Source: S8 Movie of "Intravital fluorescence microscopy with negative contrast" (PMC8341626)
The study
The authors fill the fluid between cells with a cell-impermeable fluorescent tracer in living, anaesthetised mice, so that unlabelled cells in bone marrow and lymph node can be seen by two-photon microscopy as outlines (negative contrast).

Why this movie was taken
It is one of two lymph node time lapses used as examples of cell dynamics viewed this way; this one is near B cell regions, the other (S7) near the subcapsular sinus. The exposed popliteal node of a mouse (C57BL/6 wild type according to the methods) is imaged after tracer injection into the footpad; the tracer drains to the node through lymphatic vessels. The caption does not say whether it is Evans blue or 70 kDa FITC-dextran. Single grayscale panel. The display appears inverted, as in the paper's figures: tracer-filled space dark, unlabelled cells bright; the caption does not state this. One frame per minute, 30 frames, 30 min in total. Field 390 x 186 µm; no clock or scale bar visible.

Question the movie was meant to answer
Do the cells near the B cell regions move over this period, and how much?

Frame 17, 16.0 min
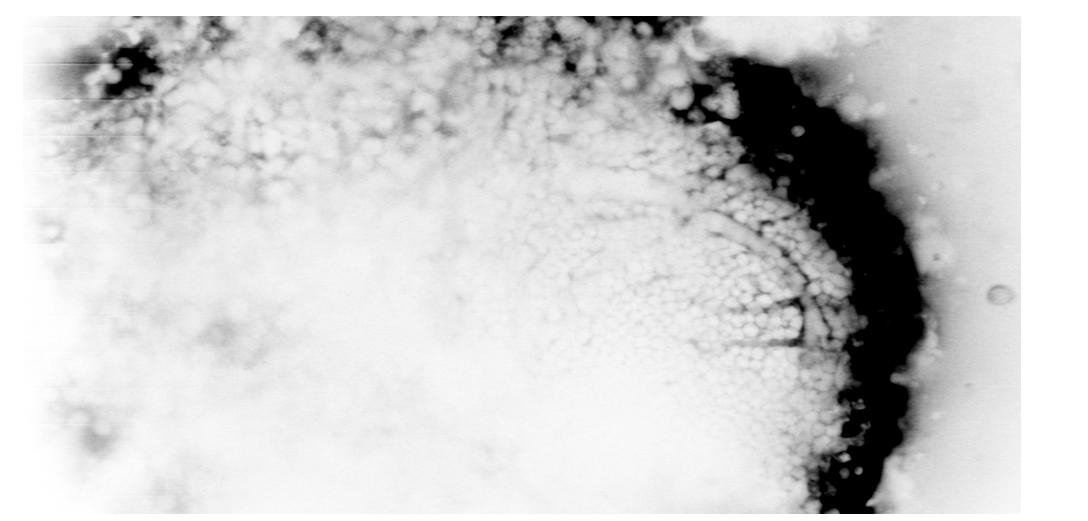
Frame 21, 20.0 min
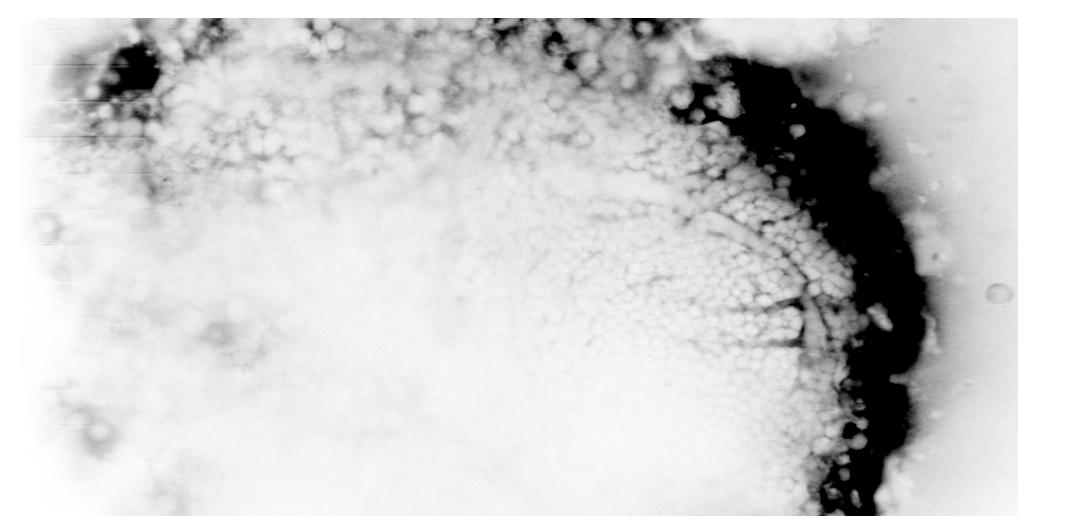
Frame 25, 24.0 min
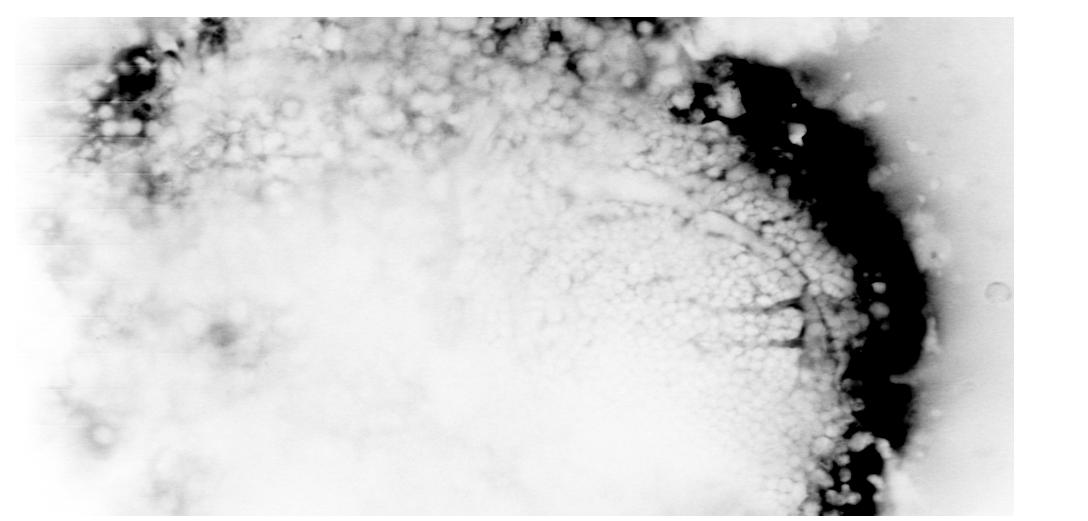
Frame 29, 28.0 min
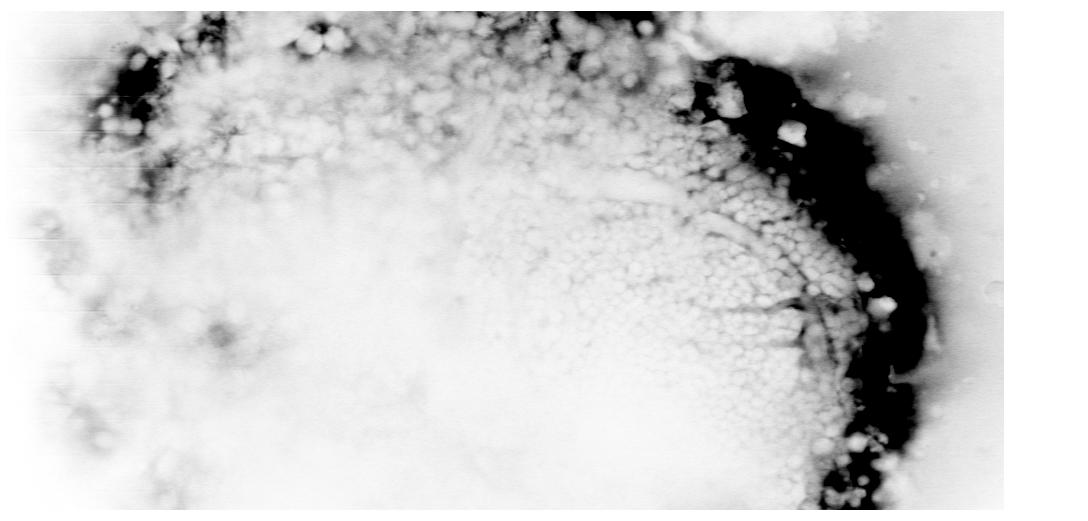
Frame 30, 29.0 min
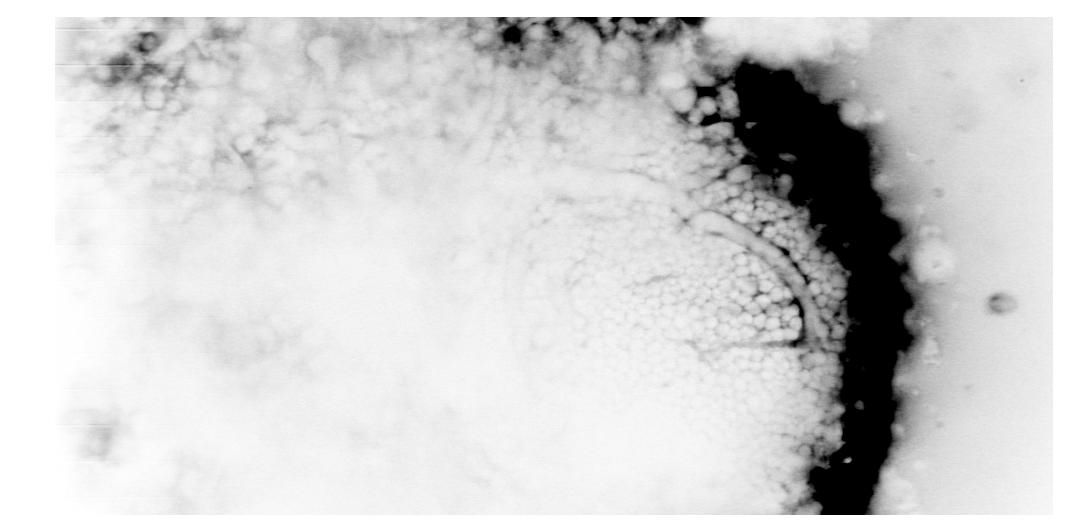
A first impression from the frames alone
Two apparent crossings use nearly the same diagonal route and end at the same stationary cell. Seen: at 17-20 min and again at 26-28 min, a ragged wall profile is followed by a mid-lumen profile and then by contact with the same round floor cell. The packed layer and a fixed outer-wall projection hardly change. Inference: leukocytes may follow a strand across the lumen, or the floor cell may be a docking or entry site. The direction runs across the channel, which does not suit simple drift with lymph. Identity between frames is assumed, because a cell can move more than its own length in one minute.

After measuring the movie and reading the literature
Two cells cross a lymph channel alike
Nine minutes apart, two cell outlines left nearly the same spot on the outer wall of a mouse lymph-node channel and appeared to reach the same stationary cell at the inner side, but two events in one focal plane could coincide by chance and no strand joining the walls was seen.

The first reader's sequences are visible, but the tests needed to call them a shared route or docking site either cannot be run or came out against it. One plane per minute cannot establish cell identity or depth. The strand search was negative: between events the path holds no more signal than parallel lines beside it, while a small fixed profile at its inner end and a thin cell tail are detected. The chance test is not significant.

The subcapsular sinus is the lymph-filled space between capsule and follicle, here a black band in which unlabelled cells look bright. In frame 18 a ragged profile sits at the outer wall, in 19 one lies mid-lumen, in 20-21 it touches a round cell on the inner side, and in 22 it is gone. Frames 27-29 repeat this. Wall positions differ by about 1.6 µm and mid-lumen positions by about 3.5 µm. Registration drift is within 0.2 px.

Focus shifts, and the round cell's own fading follows a static neighbour (r = 0.83). The mid-lumen visitors are not focus: their window is nearly empty in every other frame. The wall profiles are less secure, since shallow planes brighten the same place, so frame 17 is not counted.

The shared end is loose. The visitors finish 8.6 µm apart, on different sides of the round cell. Contact is firm in frames 20, 21 and 29 but depends on threshold in 28. Neither is seen entering tissue, and frame 30 jumps to another plane. Of five wall profiles, three leave the wall, and two of those three reach this cell; the third, the best tracked, takes another route and end in frames 22-29. With five independent starts, a pair this alike arises in 25-36% of post-hoc simulations; with three, 8-12%.

S7 shows cells and short chains in the lumen but is too crowded to track. 

The source paper compares motility in sinus and follicle only and describes no crossings. PMC7048855 already reports strands spanning the sinus, crawling cells and repeated floor crossing at one location; PMC5017864 and PMC9072412 report sinus lymphocytes contacting macrophages. Possible reuse of a path through the lumen is all that is left as new.

Verdict: real profiles, probably ordinary traffic (about 65%); guidance and docking are untested. Fast volumes with collagen and CD169 labels would decide.

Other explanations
1. A strand or a process of the round cell guides both (13%). FOR: near-shared wall start; fixed satellite at (887,326) in frames 8, 14 and 18-29; floor-ceiling strands about 16 µm apart are published. AGAINST: between events (frames 22-26) the outer corridor has no more signal than parallel corridors (0.06 against 0.09-0.48 at shifts of -10 to -40 px and 0.0 at +10; peak 3.6 in the box), while the satellite reads 14-28 and a thin tail of visitor A reads up to 66. A strand below resolution or black-clipped would be missed.

2. Round cell is a docking or entry site (7%). FOR: 2 of 3 crossings reach it; contact at the strict threshold in frames 20, 21, 29. AGAINST: ends 8.6 µm apart on different sides; 0 of 2 seen entering; A gone after 2 frames; B has no follow-up; C ends elsewhere.

3. Separate cells rising through the plane, or carried by lymph (15%). FOR: steps exceed a cell length, focus varies, single plane, 1 min sampling; A, B and D all have an upward component. AGAINST: wall-then-mid order occurs twice; C moves continuously across; frames of similar focus without visitors (9, 10, 14, 23-25) leave both windows near zero.

4. Focus or registration artefact alone (<3% for mid-lumen visitors; more likely to contaminate wall profiles).

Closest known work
PMC7048855 (passages opened), nearest: fibres span the sinus floor to ceiling about 16 µm apart; activated T cells crawl on the floor at about 12 µm/min; some cross the floor at the same location, read as preformed structures. Same: leukocytes in the sinus and reuse of a site. Differs: transferred labelled cells; the reused site is in the floor. Left as new: only possible reuse of a path through the lumen from the outer wall, 2 events. 
PMC5017864 (passages opened): innate-like lymphocytes cross the macrophage layer both ways and contact macrophages; no shared route from the outer wall. 
PMC9072412 (passages opened): memory B cells enter the sinus, interact with SCS macrophages and return; no shared route in passages read. 
PMC8231499 (passages opened): lymph-borne neutrophils stay mainly in sinuses; DCs exit via floor pores. 
PMC2933709 (not opened; search result): reticular network as a lymphocyte pathway in the node cortex.

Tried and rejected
Strand: no corridor excess over parallel lines between events. 
Focus as cause of mid-lumen visitors: rejected; as a contributor to wall profiles: not rejected, frame 17 dropped. 
Round cell as a late arrival: rejected, present in frames 8 and 14. 
Common end point: weakened, ends 22 px apart, frame-28 contact threshold-dependent, C ends elsewhere. 
Brightness excess as a contact test: dropped, because the window can include the visitor. 
S7 rate: not countable.

